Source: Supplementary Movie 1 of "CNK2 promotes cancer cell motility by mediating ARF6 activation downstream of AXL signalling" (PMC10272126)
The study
The authors study the scaffold protein CNK2 in human cancer cell lines. They deplete it with shRNA, put back different versions of it, and test cell motility and the signalling linked to it.

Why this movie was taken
It is a wound healing-like assay with U2OS osteosarcoma cells. Cells were grown to a confluent monolayer in 2-well culture inserts, and the insert was removed to leave a cell-free gap. Four labelled panels run side by side, left to right: shNT (non-target shRNA control); shCNK2 #1 (CNK2 depleted); shCNK2 #1 + GFP-CNK2A; shCNK2 #1 + GFP-CNK2B. CNK2A and CNK2B are two splice variants; CNK2A has a C-terminal extension. The added constructs are insensitive to the shRNA. Images are greyscale phase contrast (10x objective), taken every 5 min according to the methods; no fluorescence is shown, so GFP is not visible. The printed clock (hr:min) runs from 00:00 to 36:00. No scale bar is visible in the frames supplied.

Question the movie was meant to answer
How do the cell sheets and the gap change over time in each of the four conditions, and do the conditions differ?

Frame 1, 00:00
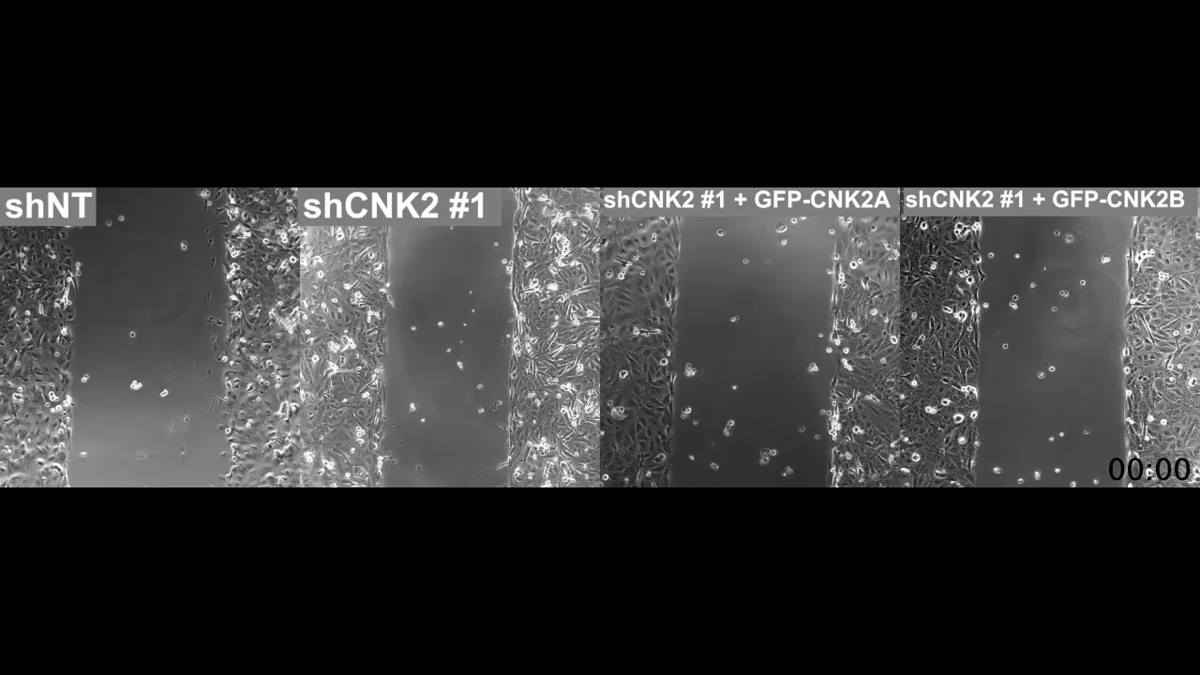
U2OS cells are osteosarcoma cells of mesenchymal type. When a neighbour disappears, contact restraint is lifted on the open side, and such cells typically polarise toward it: Rac-driven actin assembly pushes out a lamellipodium, new adhesions grip the substrate, and myosin pulls the rear along. Lifting an insert, unlike scratching, leaves few crushed cells, so free space is probably the main cue. CNK2 is a membrane-associated scaffold linked in other work to Ras/Raf signalling and to regulators of Rho- and Arf-family GTPases, so it could tune this machinery. The experiment asks whether sheets lacking CNK2 advance differently, and whether either splice variant restores the behaviour. Over 36 hours, division can also help fill the gap.

At 00:00 migration into the gap has not visibly begun. In all four conditions, two dense sheets face each other across open substrate, with nearly straight fronts still shaped by the insert wall. In the close-up, CNK2-depleted border cells are spread and packed, several lying along the edge, with no broad protrusions reaching outward. The round, phase-bright bodies in the gaps are probably loose or dying cells. The depleted sheets start with a somewhat narrower gap than the others, so distance advanced will be a fairer comparison than closure alone.

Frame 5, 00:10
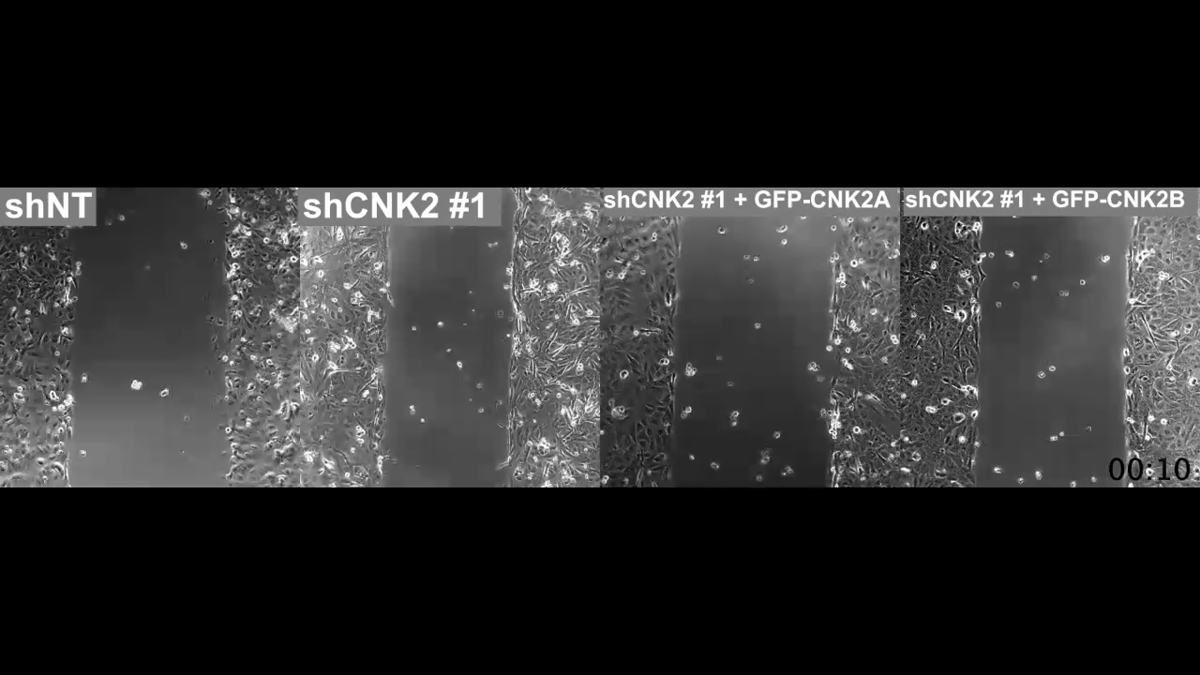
Over these ten minutes, none of the four sheets has advanced measurably. Both fronts in each condition keep their insert-shaped line, and in the close-up the CNK2-depleted border cells hold their positions, several still lying along the edge without a broad lamellipodium.

This says little about CNK2 yet. In other work, Rac and actin can respond to a free edge within minutes, but a cell must still build adhesions, polarise and pull its body forward. At the tens of micrometres per hour at most that such cells usually manage, ten minutes would move a front only a few micrometres. Early signalling or fine ruffling could therefore be under way unseen, especially as compression smooths the faint cell margins.

Most of the round bodies in the depleted gap barely move, so they have probably settled on the substrate rather than drifting freely. They remain rounded, with no sign yet of spreading or helping to fill the gap.

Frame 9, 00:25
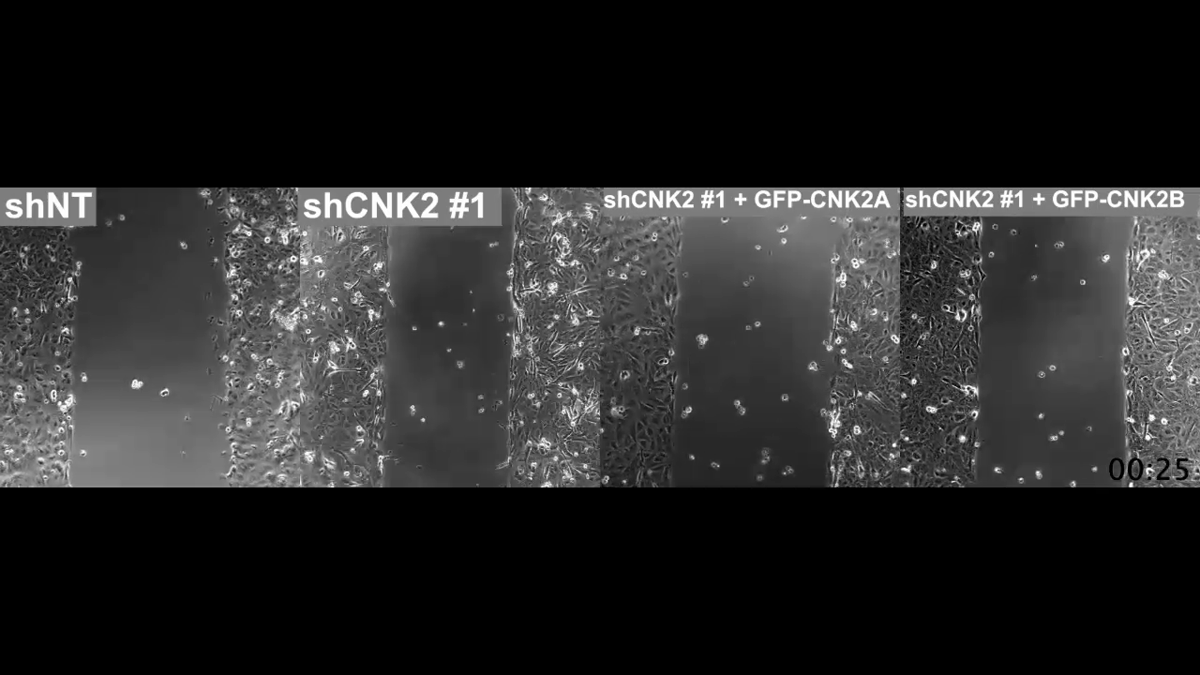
At 25 minutes the cells are still in the lag before migration. In all four conditions the fronts keep the line left by the insert, and the CNK2-depleted border cells in the close-up hold their places, the same elongated cells still lying along the edge rather than turning toward the open side. Whatever polarity signalling the free edge has started, it has not yet become visible protrusion or forward pull, so no effect of CNK2 or of either splice variant can be read here.

The change is mainly among the rounded bodies. Several in the CNK2A and CNK2B gaps shift between frames without spreading or extending processes, which fits loose cells carried by the medium better than crawling. In the depleted gap most stay put, though one slides along the gap and another becomes dimmer and more lobed in place. That second one could be starting to attach, blebbing or simply moving out of focus; one frame cannot decide.

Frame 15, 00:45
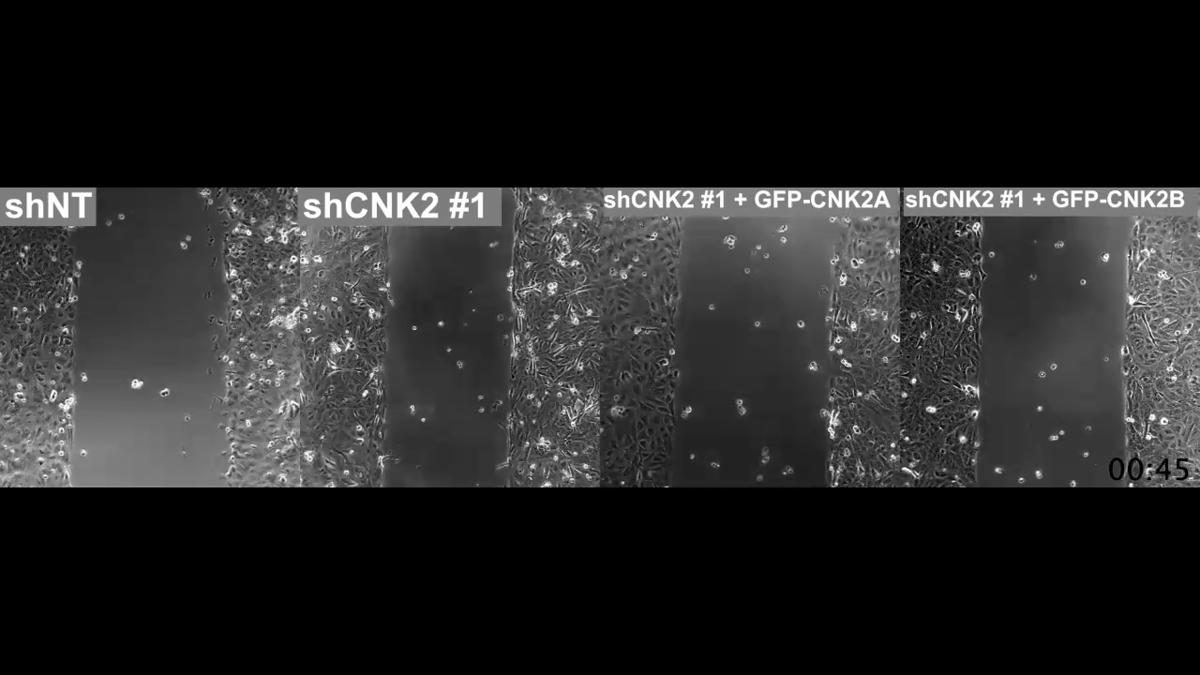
The border cells are still in the lag before migration at 45 minutes. None of the four fronts has moved measurably, so there is still no difference between conditions to assign to CNK2. In the close-up, the cells re-expressing CNK2B stay packed against the insert line. Several lie along it, and none has a resolvable lamellipodium. The long, narrow cell just behind them keeps its place and orientation. These cells may already be remodelling actin and adhesions, but at this resolution that would not show until their bodies move.

The rounded bodies are a mixed population. In the CNK2A gap, a small clump travels along the gap by more than half its width in 20 minutes, while some nearby bodies barely move. That is far too fast for crawling, so the clump is probably drifting unattached while its neighbours have settled. Near the CNK2B front, a rounded body appears and then stays put, probably having settled from the medium, but it has not spread.

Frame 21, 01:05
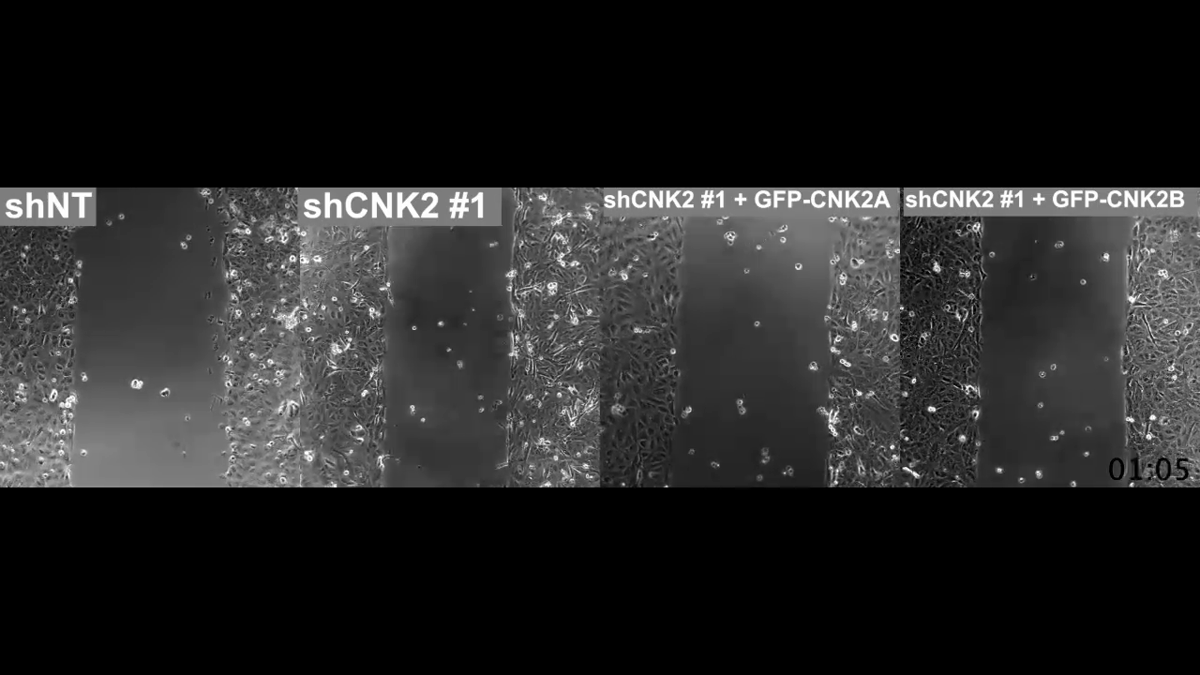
The border cells are still not migrating detectably after an hour. No front has moved clearly beyond its insert line in any condition, and the CNK2B border cells stay packed, with the narrow cell behind them holding its place. Their brief sideways step is field shift, since the settled bodies move with them. The wait is becoming informative: if the gap is the usual half millimetre or so, cells crawling steadily at 20–30 µm per hour should by now have produced a small but noticeable advance. The cells are therefore probably still building polarity and adhesions, or moving more slowly than that. Because controls share the delay, it cannot be blamed on CNK2 loss.

In the CNK2A gap, two rounded bodies travel the same way along the gap. One covers over a third of the gap's width in 20 minutes, while a neighbour stays fixed. This shared, rapid motion supports drift of unattached cells in the medium beside a cell that has settled without spreading.

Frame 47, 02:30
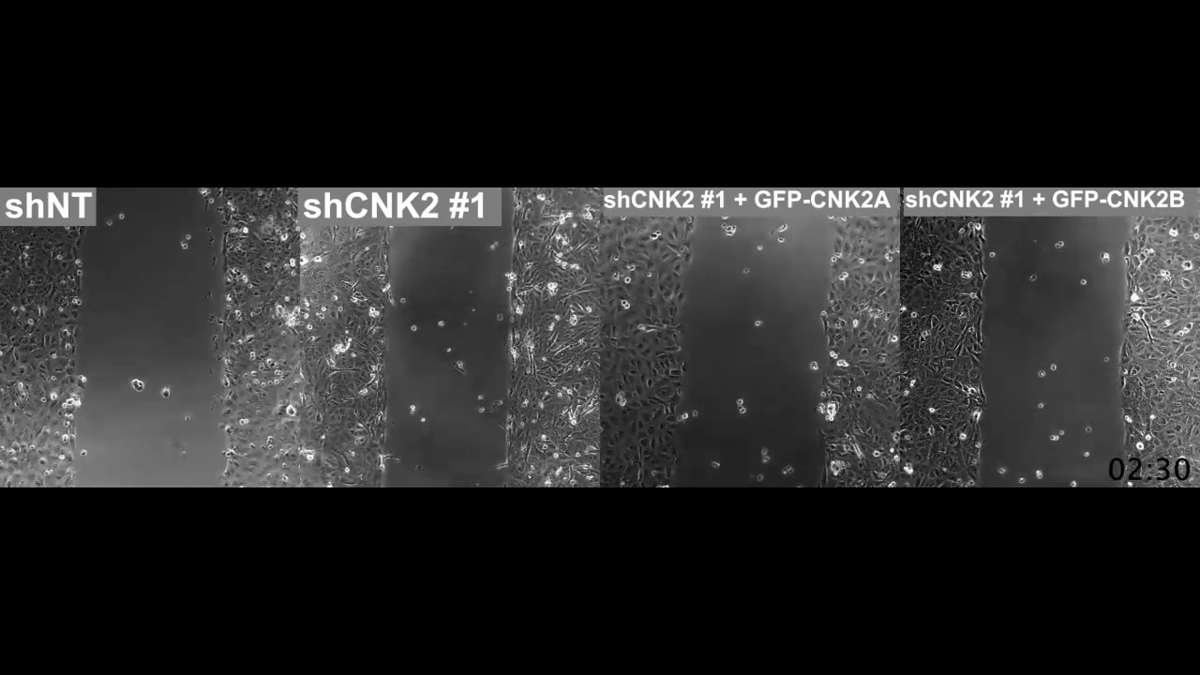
The first sheets are leaving the lag: since the insert was lifted, the CNK2A gap has narrowed by about 6% and the control gap by about 4%, some 10–15 µm per front if the gap is half a millimetre. In CNK2A one border cell already leans out ahead of its front. The CNK2B and CNK2-depleted fronts have not clearly moved. Broad lamellipodia and cells detaching from the border are still absent, and the differences are too small to rank the conditions.

A separate event is rounding inside the CNK2B sheet. A border cell that was small and bright swells into a rough-surfaced ball by 01:55, then becomes more compact by 02:15. At 02:30 a second bright, lobed body appears beside the upper end of the long, narrow cell, whose remaining length is unchanged. Rounding fits either cells entering mitosis or cells dying, and the rough outline suggests blebbing. No daughter pair is visible, so division cannot be claimed, and a floating clump landing on the sheet is also possible.

Most rounded bodies in this gap stay fixed and unspread, adding nothing to closure.

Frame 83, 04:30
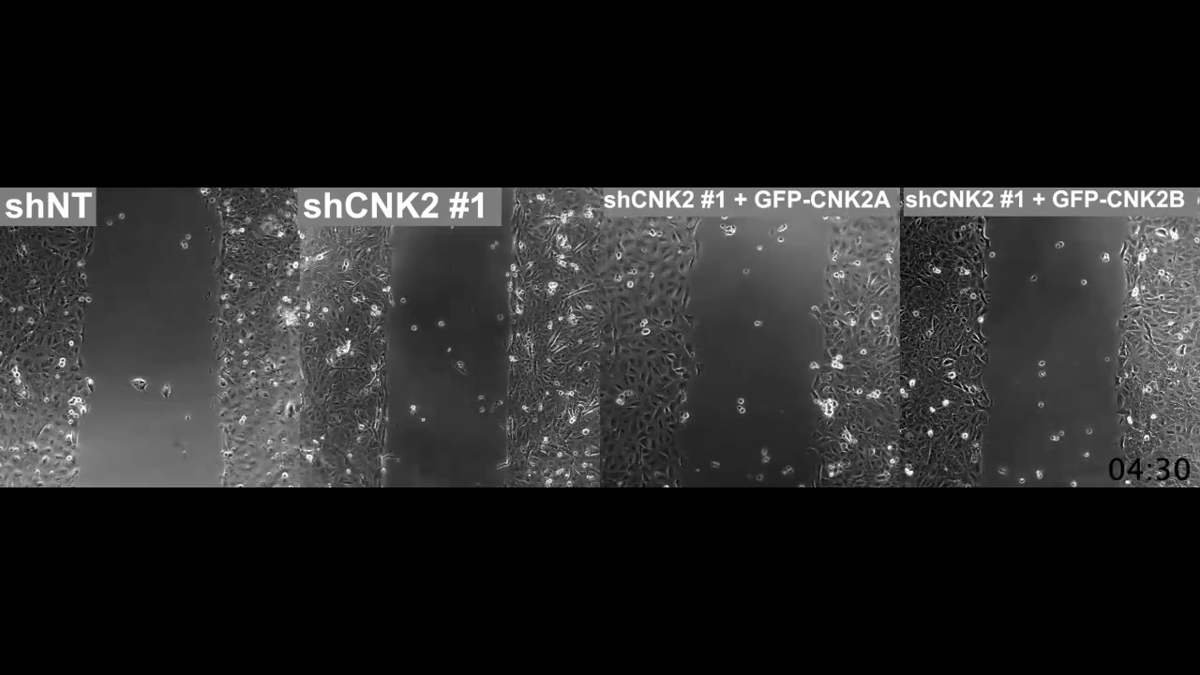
The sheets that contain CNK2 are now advancing, while the depleted sheet mostly is not. Over two hours the control and CNK2A gaps narrow by roughly 6–9% and the CNK2B gap by about 5%. Their fronts lose some of the straight insert line and become slightly scalloped as some border cells move ahead of others; in CNK2A one cell leads its front, trailing a slender tail. Individual cells have therefore begun to protrude and pull forward, although the lamellipodia are too thin to resolve.

The CNK2-depleted front in the close-up stays almost on its original line, and its gap narrows by 2% at most. Its border cells do rearrange: several become longer and more distinct along the edge, so they are not simply inert. Their long axes run parallel to the gap, and only one thin, branched process, already present at 02:30, reaches outward. CNK2 loss may hinder outward polarisation or protrusion, but this early difference is small and could still be a longer lag. The settled bodies remain unspread.

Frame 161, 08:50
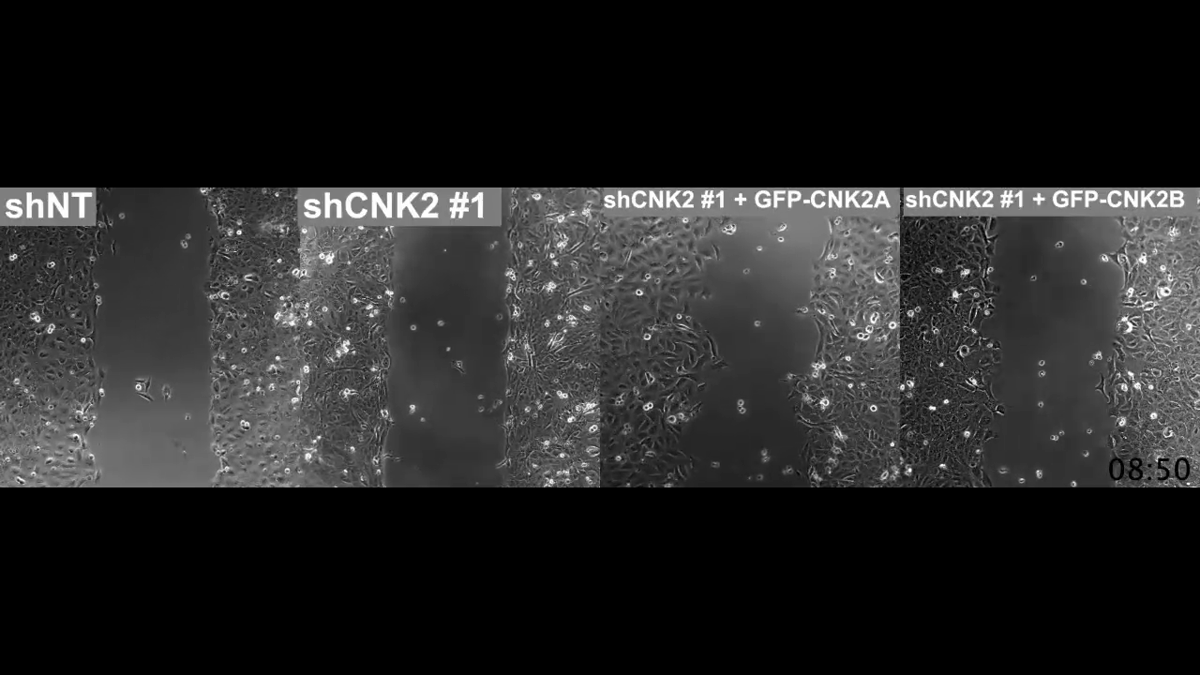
The CNK2-containing sheets are now migrating, while the depleted sheet barely advances. Since 04:30 the gap narrows by roughly a seventh in the control, a fifth in CNK2A, about a seventh in CNK2B and no more than about 5% without CNK2. CNK2B cells thus keep pace with the control so far. Depleted border cells mostly stay along the insert line, so a longer lag or weak outward polarisation both remain possible. CNK2A cells break into a ragged front, suggesting more independent crawling; their sheet also looks sparser, which could contribute.

The control front advances steadily and stays cohesive, at about 6–8 µm/h if the gap is half a millimetre, probably through protrusion and traction. Behind it, two cells round up and become paired bodies that then flatten, most likely divisions. These add cells, but the broad advance points mainly to migration.

In the control gap, one attached body opens into several elongated processes, probably a few cells spreading apart; one part then rounds up, perhaps for mitosis. This small island hardly travels.

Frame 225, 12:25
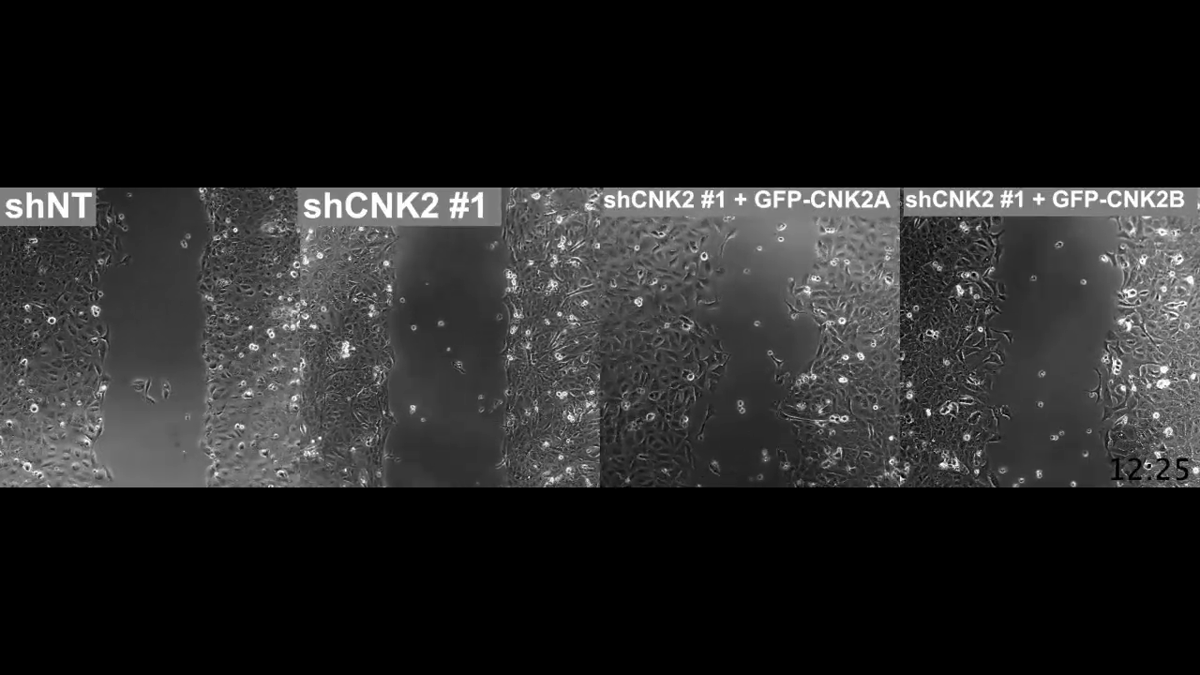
The sheets that contain CNK2 keep migrating, while the depleted sheet still holds close to its insert line. Over these three and a half hours, the gap narrows by roughly a sixth in the control, about a tenth with CNK2B, a quarter or more with CNK2A, and barely at all without CNK2. CNK2A cells advance unevenly: elongated cells reach into the lower half of the gap, leaving it much narrower than the upper part. This fits crawling by loosely coordinated cells better than a sheet moving as one. A lag alone now explains the depleted cells less easily, so weak protrusion or outward polarisation becomes more likely, though the movie cannot identify the molecular step.

Behind the CNK2A front, several single rounded cells become touching pairs within about 25–45 minutes, and at least one pair then flattens into the sheet, so these are very probably divisions. Mitosis and migration run together here, but these divisions lie well behind the edge and probably contribute little directly to its advance.

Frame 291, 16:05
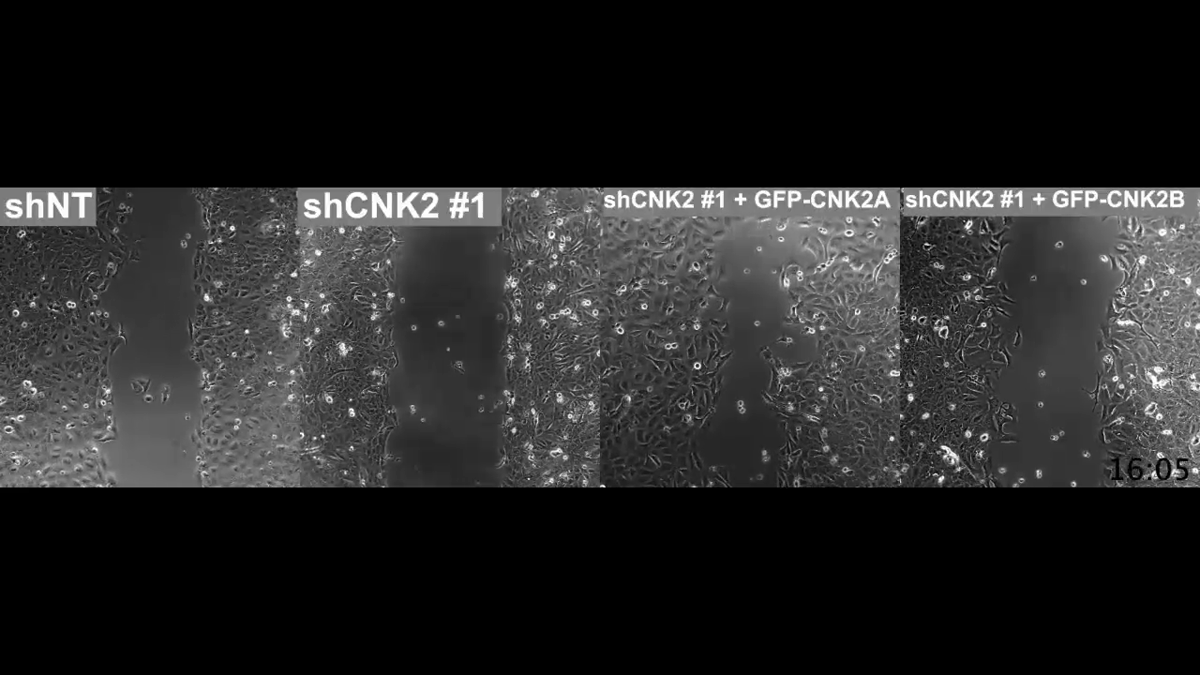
The CNK2-depleted cells are still cycling while migrating very little, which helps separate the two processes. At the depleted front in the close-up, one border cell rounds up around 13:35, looks paired by 14:10 and has flattened by 14:50. A cell just behind it follows a similar course, and another border cell rounds around 15:30. These are very probably divisions, yet that edge stays on almost the same line. The opposite depleted front creeps outward by a little over 10 µm, so the gap narrows by about 7%. Cell-cycle arrest or general ill health is therefore a weaker explanation than poor protrusion, polarisation or traction, although some bright bodies may be dying cells. New cells at the border do not by themselves push the sheet outward.

The control gap narrows by roughly another fifth and the CNK2B gap by a little under a tenth, so CNK2B cells now fall behind the control. CNK2A cells close more than a quarter of what was left, advancing most clearly along the middle of one front, where a lobe of cells fills part of the former bay. Both variants support some migration, with CNK2A faster, but its sparser sheet still complicates that ranking.

